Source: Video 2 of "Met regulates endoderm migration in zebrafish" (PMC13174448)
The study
The authors film endodermal cells in living zebrafish embryos during gastrulation and use inhibitors, mutants and morpholinos to test whether the receptor tyrosine kinase Met, and its usual ligand Hgf, play a part in their migration.

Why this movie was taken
It compares embryos from a cross of met ucm124 heterozygotes: wild-type (+/+), heterozygous (+/−) and homozygous (−/−). The allele is a CRISPR deletion of about 5.9 kb removing the transcription start region through exon 2. Endodermal cells carry Tg(sox17:GFP), shown in white; this line also labels dorsal forerunner cells. Lateral view, dorsal to the right. Spinning disk confocal, maximum projections of stacks with 2 µm steps, one stack every 5 min, starting at 8.5 hours post-fertilization, for about 1.5 h. The file opens with a title card reading wild-type; the genotypes appear to follow one after another, probably each with its own card and with the clock restarting (inferred, not stated). Clock in minutes, top left; the last frame reads 95 min. No scale bar visible in the frames supplied.

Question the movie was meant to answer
Does the movement of endodermal cells differ between met genotypes, and if so, how?

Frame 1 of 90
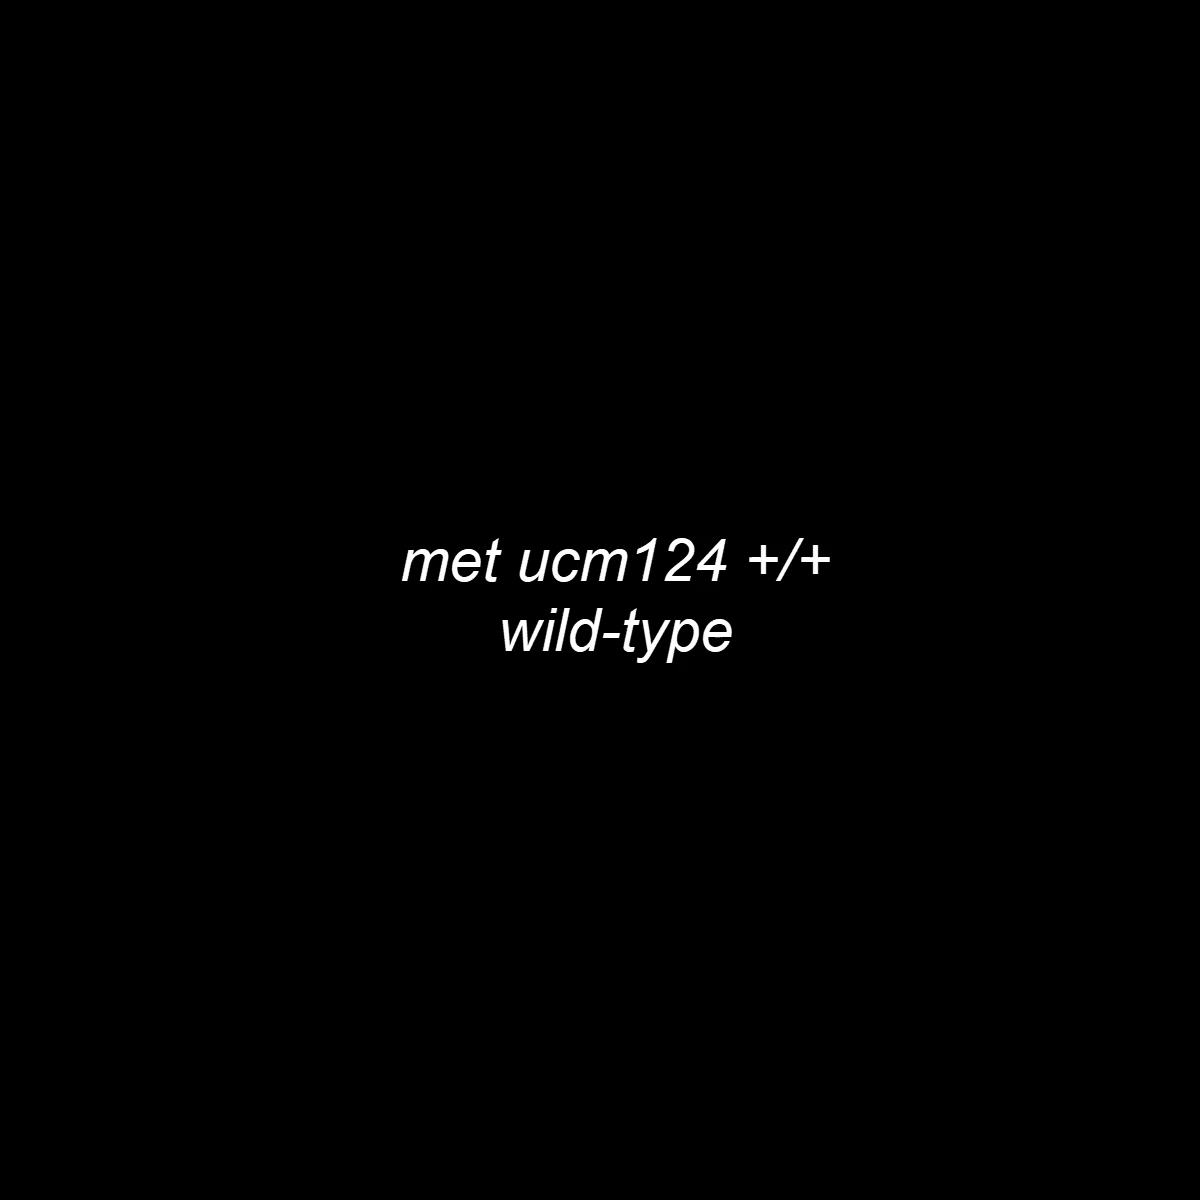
The system is the endoderm of a zebrafish embryo late in gastrulation, the sparse cell population that will form the gut lining, liver, pancreas and pharyngeal pouches. Nodal signalling at the blastoderm margin specifies these cells and turns on sox17, which drives the GFP here. From earlier work, they internalise, spread over the yolk surface as separate cells in a random-walk-like manner, avoiding one another on contact, and from about 80% epiboly migrate more and more directly toward the dorsal midline [PMC13344959], with Cxcl12b–Cxcr4a signalling coordinating them with the mesoderm. Dorsal forerunner cells also carry the reporter, but they lead the dorsal margin and later build Kupffer's vesicle, so they should be read separately.

Met is a receptor tyrosine kinase. When Hgf binds it in other cells, it signals through Gab1, PI3K, MAPK and Rac to promote protrusion, scattering and motility. In zebrafish, met is strongly expressed in the endoderm by mid-gastrulation [PMC13344959]. The ucm124 deletion removes the transcription start region and should abolish or severely reduce Met, so the mutants test whether endodermal speed, directionality or dorsal convergence needs it. Because met is reported to be off at the onset of gastrulation and to switch on only after endoderm is specified [PMC13344959], masking by maternal mRNA from heterozygous mothers is unlikely, though stable maternal protein is not excluded.

No cells are visible yet: this card introduces the wild-type embryo, the baseline for the other genotypes, with filming starting at 8.5 hours.

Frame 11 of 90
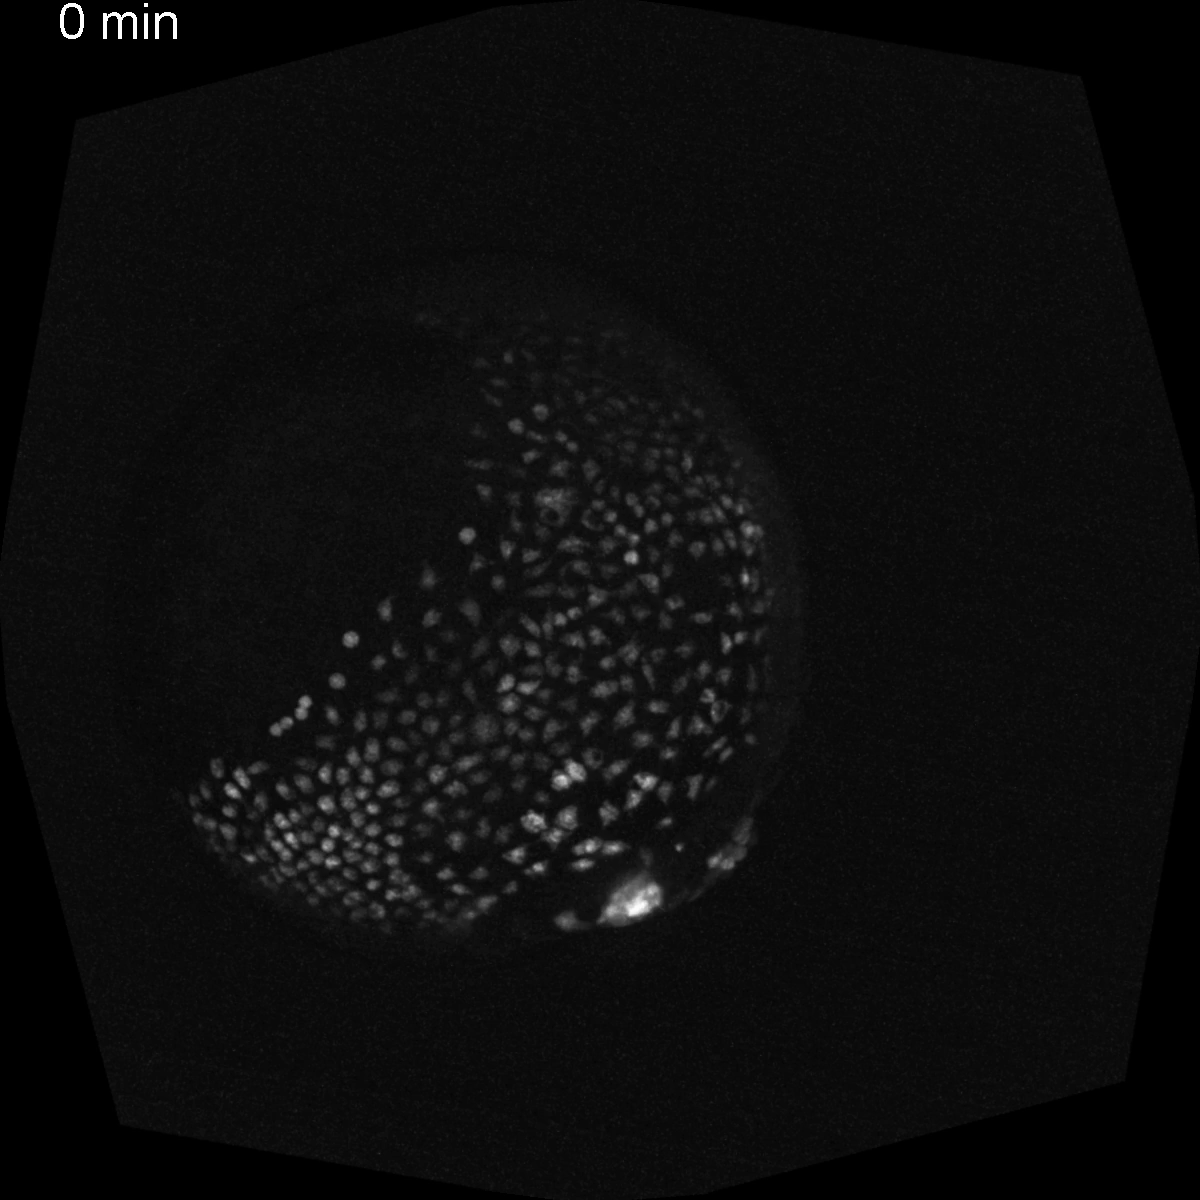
At the start of filming, the wild-type endoderm is already a dispersed sheet of mostly separate cells over the yolk. It extends far toward the animal pole dorsally but stays near the margin ventrally, leaving the ventral animal region empty. This fits earlier work in which dorsal cells internalise first and spread anteriorly.

Many dorsal and lateral cells are angular or elongated with gaps between them, suggesting active protrusion. Ventrolateral cells near the margin are rounder and more closely packed; they have probably spread less and have the farthest to go to reach the dorsal midline. A few smooth, round cells along the ventral-animal edge may be dividing or poorly attached; one frame cannot tell.

The very bright cluster at the dorsal vegetal margin is most likely dorsal forerunner cells, so its movement should not be counted as endodermal migration. This frame sets the baseline distribution; speed and direction need later times.

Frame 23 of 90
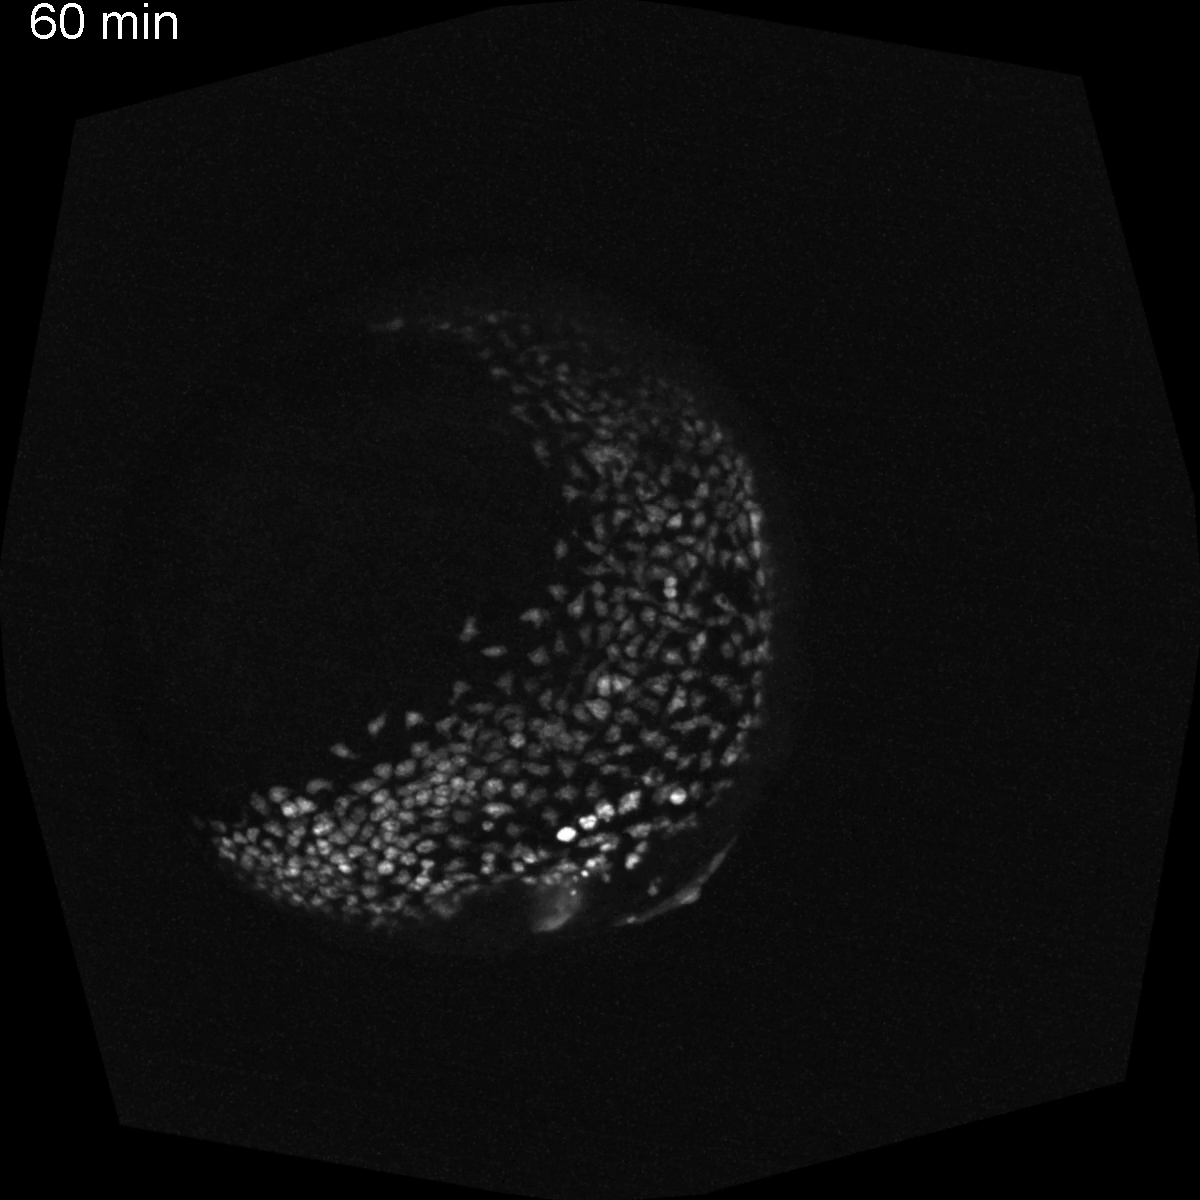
The wild-type endoderm is converging dorsally: its lateral edge retreats steadily toward the dorsal side, turning the roughly straight ventral-animal border into a deep concave one and crowding the cells behind it. The ventrolateral end near the margin shifts much less, and cells there pack into a denser band. This unequal movement argues against simple embryo rotation. Dorsally, a thin file of cells reaches farther over the animal pole, so anterior extension accompanies convergence. Angular stragglers still trail the lateral edge as separate cells, suggesting individual migration, probably with some carriage by converging mesoderm, which is unlabelled here.

The round edge cells noted earlier were most likely in mitosis: several appear as pairs within 10 min and as angular cells by 20 min. Division therefore pauses spreading only briefly.

The presumed forerunner cluster shifts vegetally and dims, probably as it leaves the imaged depth with the closing margin. This is the wild-type reference; Met's role remains untested.

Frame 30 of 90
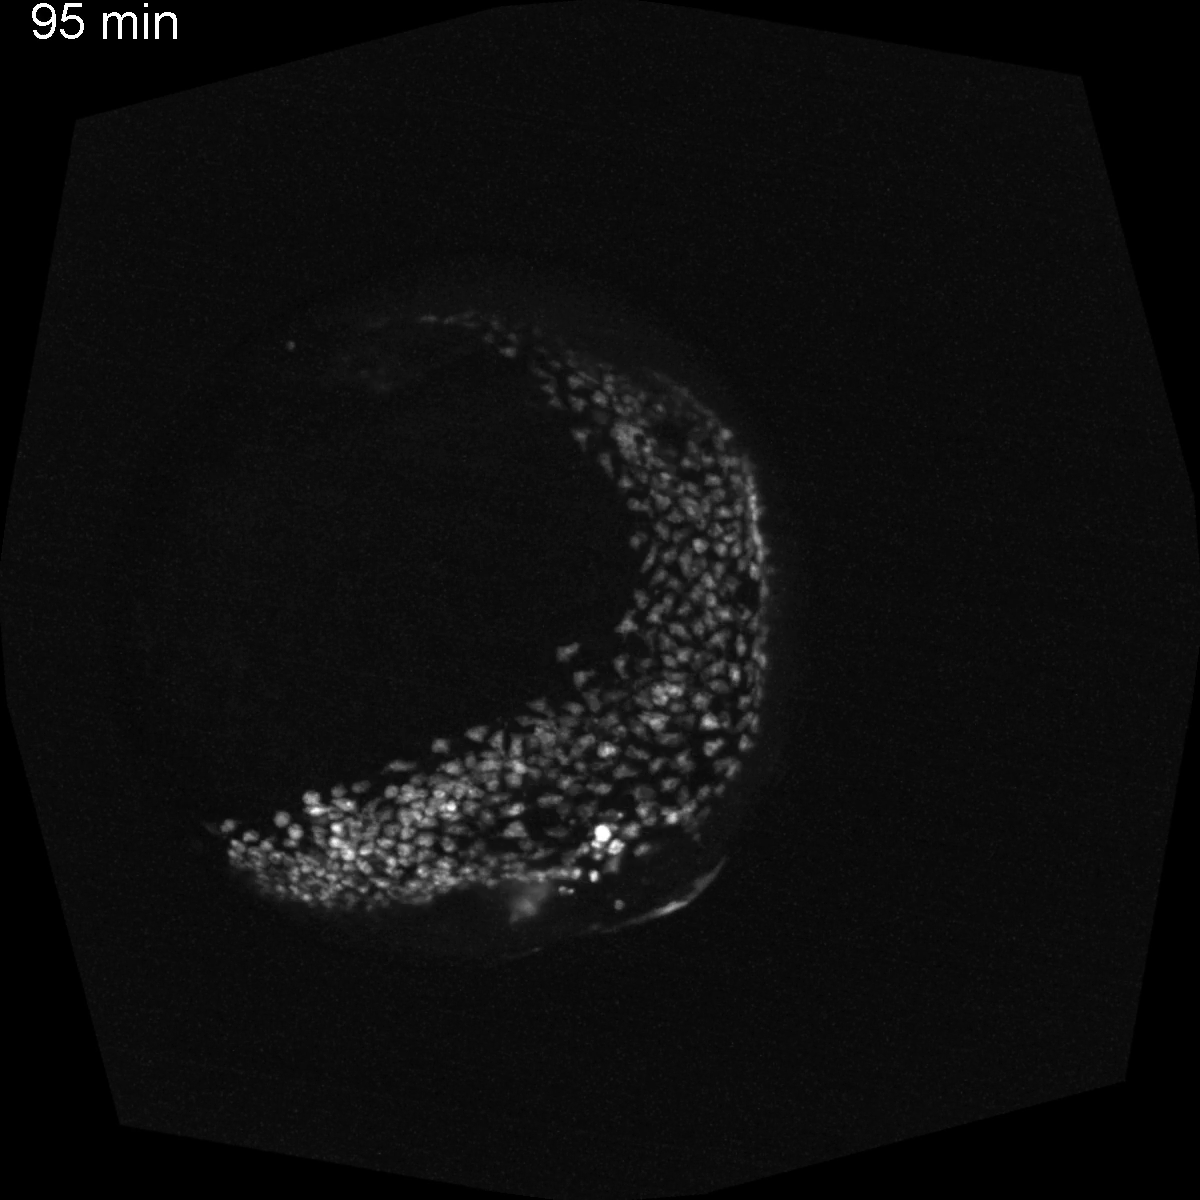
The wild-type endoderm keeps converging through 95 min at a steady pace. The lateral edge retreats dorsally again while the dorsal side stays put, so the mid-lateral band narrows by roughly a third and its cells crowd together. Too few visible divisions occur to explain that crowding; one bright pair mid-band at 60 min, probably daughter cells, soon blends into its neighbours.

An angular straggler advances in nearly equal steps and keeps its distance from the cells ahead. Such matched speed suggests shared guidance, carriage by mesoderm, or both; the frames cannot separate these.

Ventrolateral edge cells also move dorsally, yet the ventral tip stays populated, probably by cells arriving from farther ventrally, though curvature foreshortens motion there. The anterior file no longer lengthens visibly, so convergence now dominates over extension. Very bright cells near the dorsal margin, possibly forerunners, gather into a tighter group.

This narrowed band is the reference endpoint for the met genotypes.

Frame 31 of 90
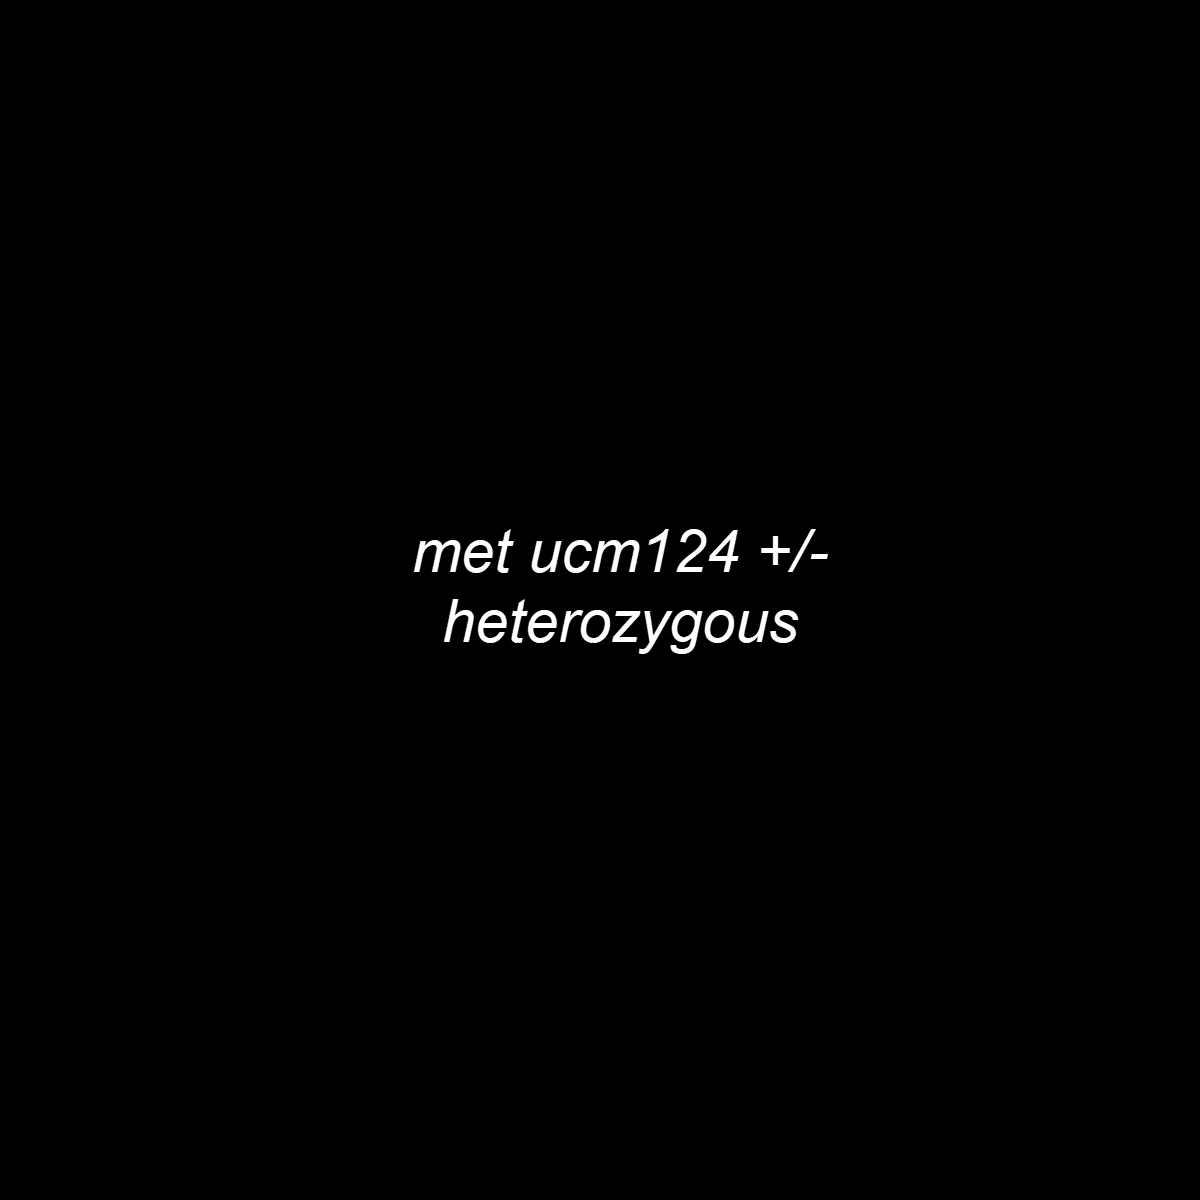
The movie now turns to a sibling embryo with one intact and one deleted copy of met; the card shows no cells, so nothing new is known yet about their behaviour. It does confirm that the genotypes follow one another, and the wild-type sequence is finished.

This embryo tests gene dosage. One working copy probably supplies about half the zygotic met transcript, unless the intact allele compensates, and receptor tyrosine kinase signalling often tolerates that loss. If so, the lateral endoderm should converge into a narrowed dorsal band much as in wild-type. Slower convergence would suggest that Met level is limiting, but one embryo could also differ through slight differences in stage or mounting. The comparison should therefore rest on how far and how directly cells move from their own starting positions, rather than on the final band shape alone.

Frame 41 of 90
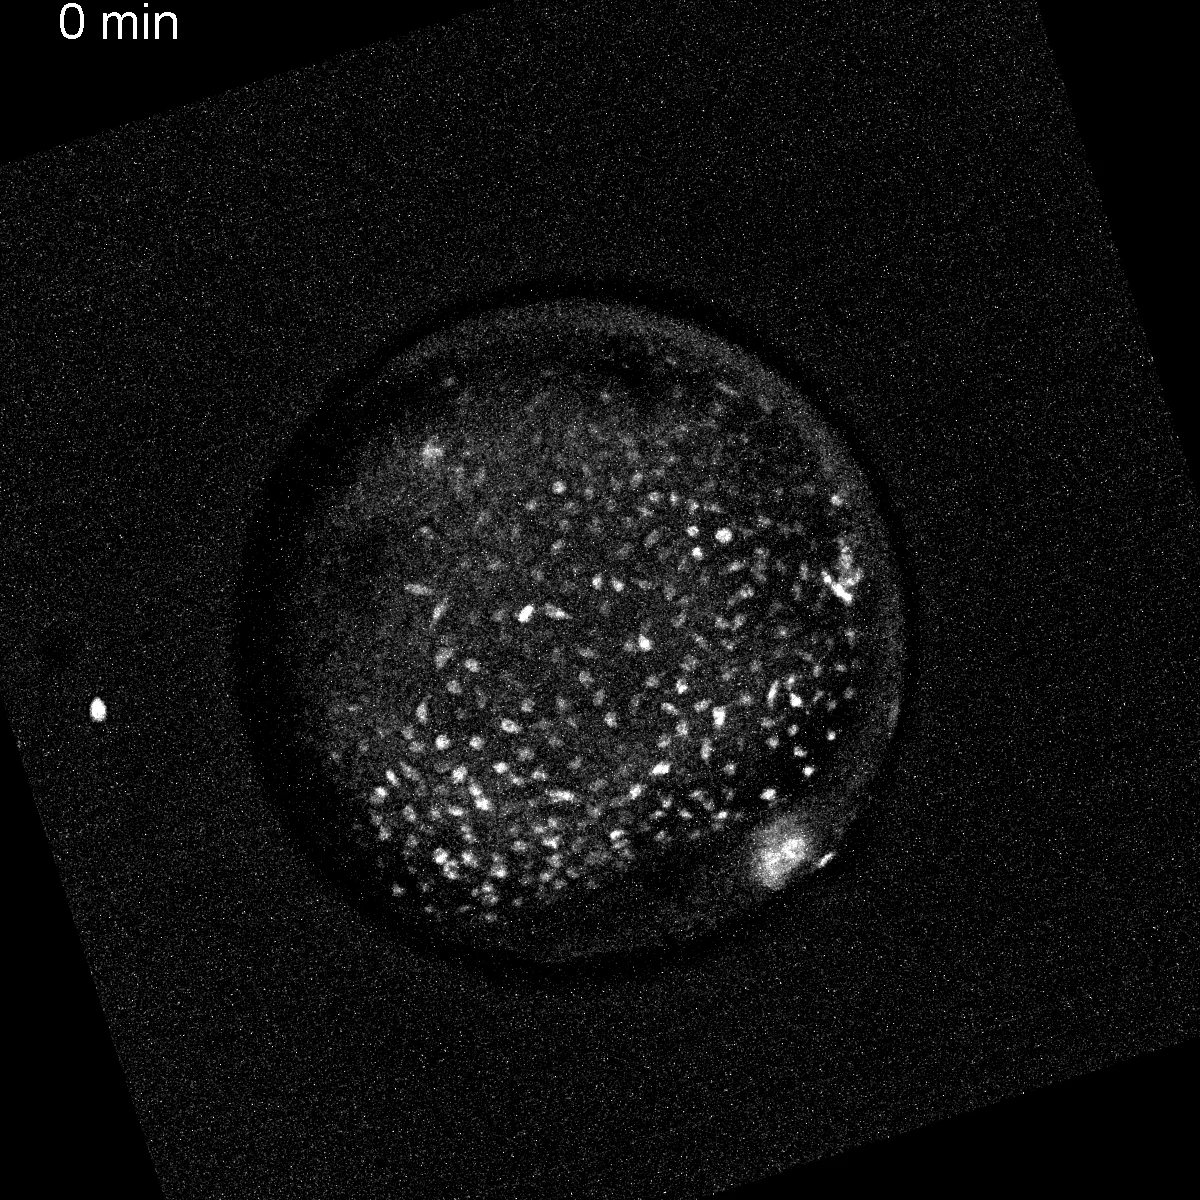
With one working met copy, the endoderm has already been specified, internalised and dispersed by the start of filming. Separate cells cover the lateral yolk and thin out toward the animal pole, while the ventral-animal region is nearly empty and the ventrolateral margin is most crowded. This is the wild-type kind of starting pattern, so halving met dosage has not visibly blocked early spreading in this embryo. The lateral band is somewhat wider than in the wild-type at 0 min and its edge is nearly straight, so this embryo appears less converged at the start, through a slightly earlier stage, its mounting, or genotype.

Many lateral cells are elongated in differing directions, consistent with individual, weakly aligned migration. A few bright, round cells and a close pair are probably dividing or newly divided. The forerunner cells most likely form the bright cluster at the dorsal margin, vegetal to a nearly cell-free gap.

Reporter signal is weak against background, so faint animal cells may be missed and cell numbers should not be compared across genotypes. Convergence can be judged only as the lateral edge moves.

